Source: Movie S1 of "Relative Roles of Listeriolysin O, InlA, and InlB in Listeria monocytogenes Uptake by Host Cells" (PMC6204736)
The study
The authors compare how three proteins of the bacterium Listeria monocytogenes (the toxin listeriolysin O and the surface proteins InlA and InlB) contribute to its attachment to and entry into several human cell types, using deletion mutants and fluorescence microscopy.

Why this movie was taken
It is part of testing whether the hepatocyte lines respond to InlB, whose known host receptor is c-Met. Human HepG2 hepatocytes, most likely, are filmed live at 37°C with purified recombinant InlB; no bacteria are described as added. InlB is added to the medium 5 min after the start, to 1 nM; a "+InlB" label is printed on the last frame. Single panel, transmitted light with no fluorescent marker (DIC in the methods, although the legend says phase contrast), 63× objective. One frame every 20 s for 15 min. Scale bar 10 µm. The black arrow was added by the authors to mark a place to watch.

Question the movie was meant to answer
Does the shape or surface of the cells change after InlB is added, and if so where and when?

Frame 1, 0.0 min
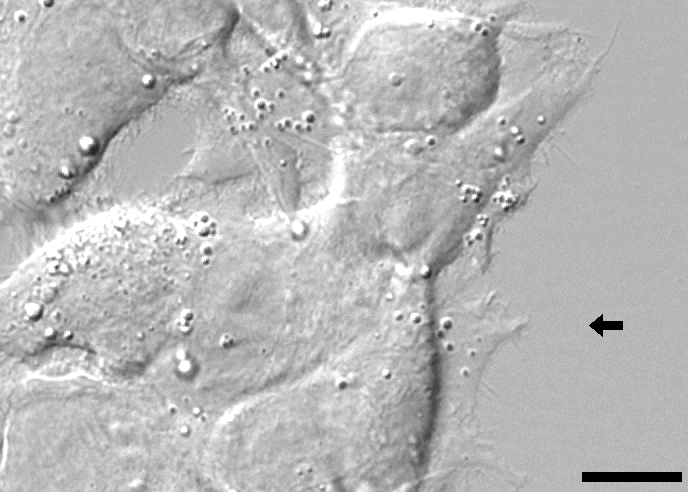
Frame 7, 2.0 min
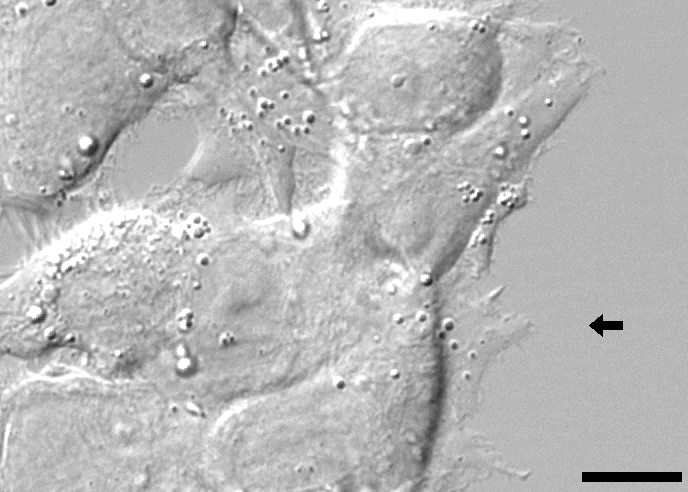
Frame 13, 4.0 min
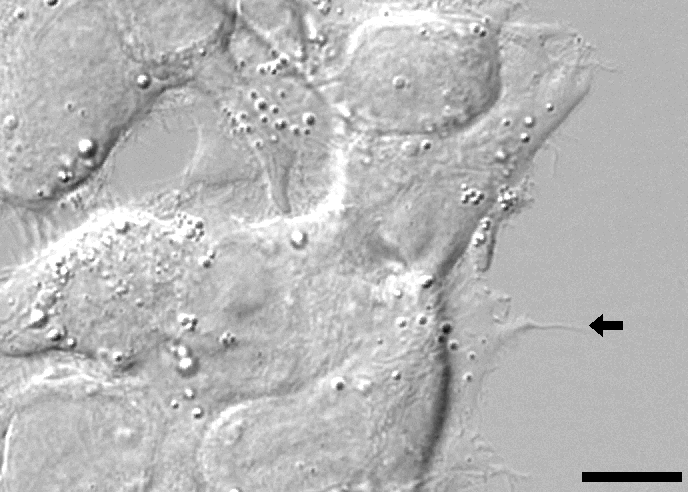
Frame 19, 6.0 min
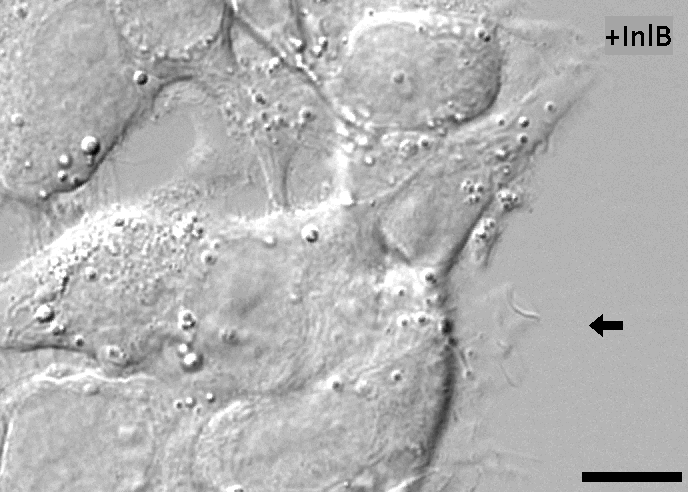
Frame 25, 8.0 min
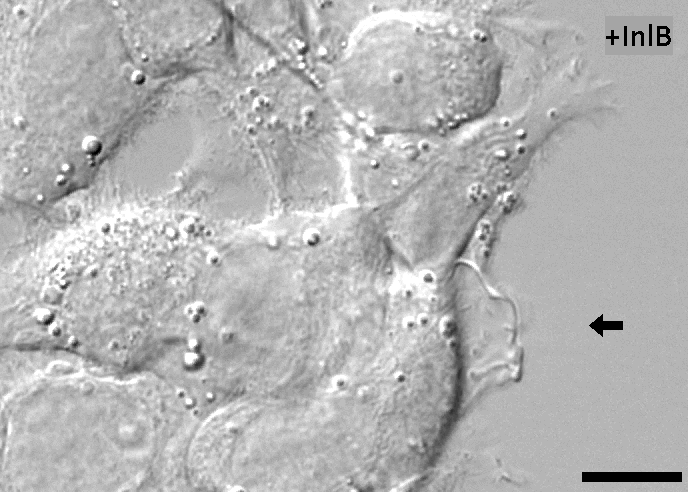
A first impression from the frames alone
The future ruffling site was already making small folds and sheets before InlB. Seen: a short curved fold stands on this part of the skirt at 0.3-0.7 min and looks like an isolated rod at 1.0 min. A faint sheet outline is there at 1.7 min, another rod at 2.0 min, small folds at 3.0-3.3 min and an angular loop at 4.0 min. The skirt already looks wider in the label frames at 4.7-5.0 min. The notes stress filopodial activity before InlB. Inference: InlB may enlarge and organise an existing protrusive hotspot instead of switching on a quiet edge. This would weaken a simple before/after reading and could explain why this border responds first.

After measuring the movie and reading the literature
Small folds came before the InlB ruffles
In these movies the edges of human liver-cancer cells already raised folds in the five minutes before the bacterial protein InlB was added, so the later ruffling in the main movie is an increase on a moving edge rather than a start from rest, and whether the early folds mark where InlB acts is not settled.

The decisive controls are missing: no movie without InlB, none with buffer alone and none with c-Met blocked is supplied. What causes the change at 5 min therefore cannot be tested here.

The observation itself holds. In 15 of 15 frames before the brightness step that probably marks addition, a fold is detected at one place on the upper skirt, 1.4-3.4 um long, though weakly in three frames. It joins a faint sheet and reshapes between frames. The first reader's rods, sheet and loop are phases of this fold. A filopodium just below is separate. Empty background gave no signal in 46 frames.

The three other movies also show folds before InlB: a rim in Hep3B at 2.0 and 3.7-4.3 min, folds up to 5 um at the upper right border in PLC5, and long edge folds in Huh7 at 3.3-4.3 min. So 4 of 4 movies are at odds with a literal reading of the paper's "not observed in the absence of InlB". The authors did film a no-InlB condition, which I could not see.

After the step the main movie changes in form. At 5.3 min a sheet fills the bay below the filopodium; by 6.7 min it is flat; at 7.0 min a continuous rim lifts, later reaching 17.6 um. Along the whole right edge all 13 sectors rise, and in PLC5 all 16. But edge activity was already creeping up over frames 1-15 in both, so part of the rise may not be due to InlB. In Huh7 the right-hand fold was no larger in count afterwards (598 px at most before, 637 after).

Does the early folding mark where InlB acts? The evidence is split. In the main movie, sectors that folded more beforehand folded more afterwards (rho 0.70), but neighbouring sectors are not independent and the link with gain is weaker (0.41). In PLC5 there is none (-0.08), and the visible part of its previously ruffling border did not gain. In the main movie the strongest later sector was nearly quiet at first (26 to 939 px), and 4 of 8 quiet sectors became active. A thin free skirt that permits both kinds of fold is the simpler reading.

Baseline ruffles in Hep3B and regrowth of collapsed ruffles under Rac1 are known. What remains is a modest caution: score long baselines and buffer additions along whole edges in many cells.

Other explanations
1. Hotspot amplification (first reader). Test: baseline versus later folds by sector. For: main movie rho 0.70, n=13 neighbouring, non-independent sectors. Against: baseline versus gain only 0.41 in main; S3 rho -0.08 and gain -0.14, n=16. The strongest main sector afterwards (939 px) had 26 before; 4 of 8 sectors below 30 px at baseline reached over 150. In S3 the visible part of the border that ruffled beforehand did not gain (255 to 239 px; label hides part). Earlier row tests: rho 0.40 overall, 0.50 early; noisy edge toggling -0.20 and 0.08. Probability 0.25.
2. Shared geometry: a thin free skirt allows both small and large ruffles without one guiding the other. Compatible with both movies; untested. 0.5.
3. Drift, fluid addition or flow rather than InlB. For: upward trends before the label, no supplied control. Against: main band stays 960-1600 px to frame 22, then 2616-7253 from frame 23, a jump about 2 min after the step. 0.2.
4. Debris or bent filopodia. Against: fixed place in 15 of 15 frames, attached sheet, changing shape. 0.03.
5. Label later than addition. Against: label precedes the brightness step by one frame. 0.02.

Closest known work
Nearest opened: PMC9264614 (passages). Circular dorsal ruffles are rarely seen in Hep3B in plain culture and are induced by EGF or insulin; not found in HepG2 or Huh7. Same: baseline ruffles in a hepatoma line, raised by a ligand. Differs: fixed cells, dorsal rings, no site followed before and after.
PMC8042924 (passages): repeated Rac1 photoactivation re-grows collapsed ruffles; lamellipodia lift off. Same: reuse of a fold, sheet then lift. Differs: optogenetic, RPE1 cells.
PMC3237434 (passages): PDGF ruffles at 5-10 min are unconfined, later lamellipodia sit at corners, placed through paxillin. Relevant to geometry; fibroblasts.
PMC6204736 (opened; source): same movies, no baseline folds reported.
PMC3914813 (not opened; abstract opening): lamellipodia form incessantly in many cells.
Left as new: live peripheral folds before InlB in these movies, and a weak sector test. Ten searches found no test of baseline folds as predictors of InlB response.

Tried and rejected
My first filing called the hotspot repeat "clear" in S4 and said there was no upward trend before InlB; checks do not support either, and both are withdrawn. The S4 sector test (pre-gain rho -0.78; rose in 9 of 17) is set aside: up to 252 px in its background control and a large dark edge at left. Foreground-area maps: control box read 35 um2 before and 0.6 after, rejected. Noise-normalised counts: noise fell from 1.7 to 1.4 at the step, so a fixed threshold was used. Upper-flank polygon: cell movement. S2 counts: body texture and changing brightness. S3 counts under the label after frame 14 and the constant from the arrow in an S4 box: not used. view_frames at gain 1.5 saturated.

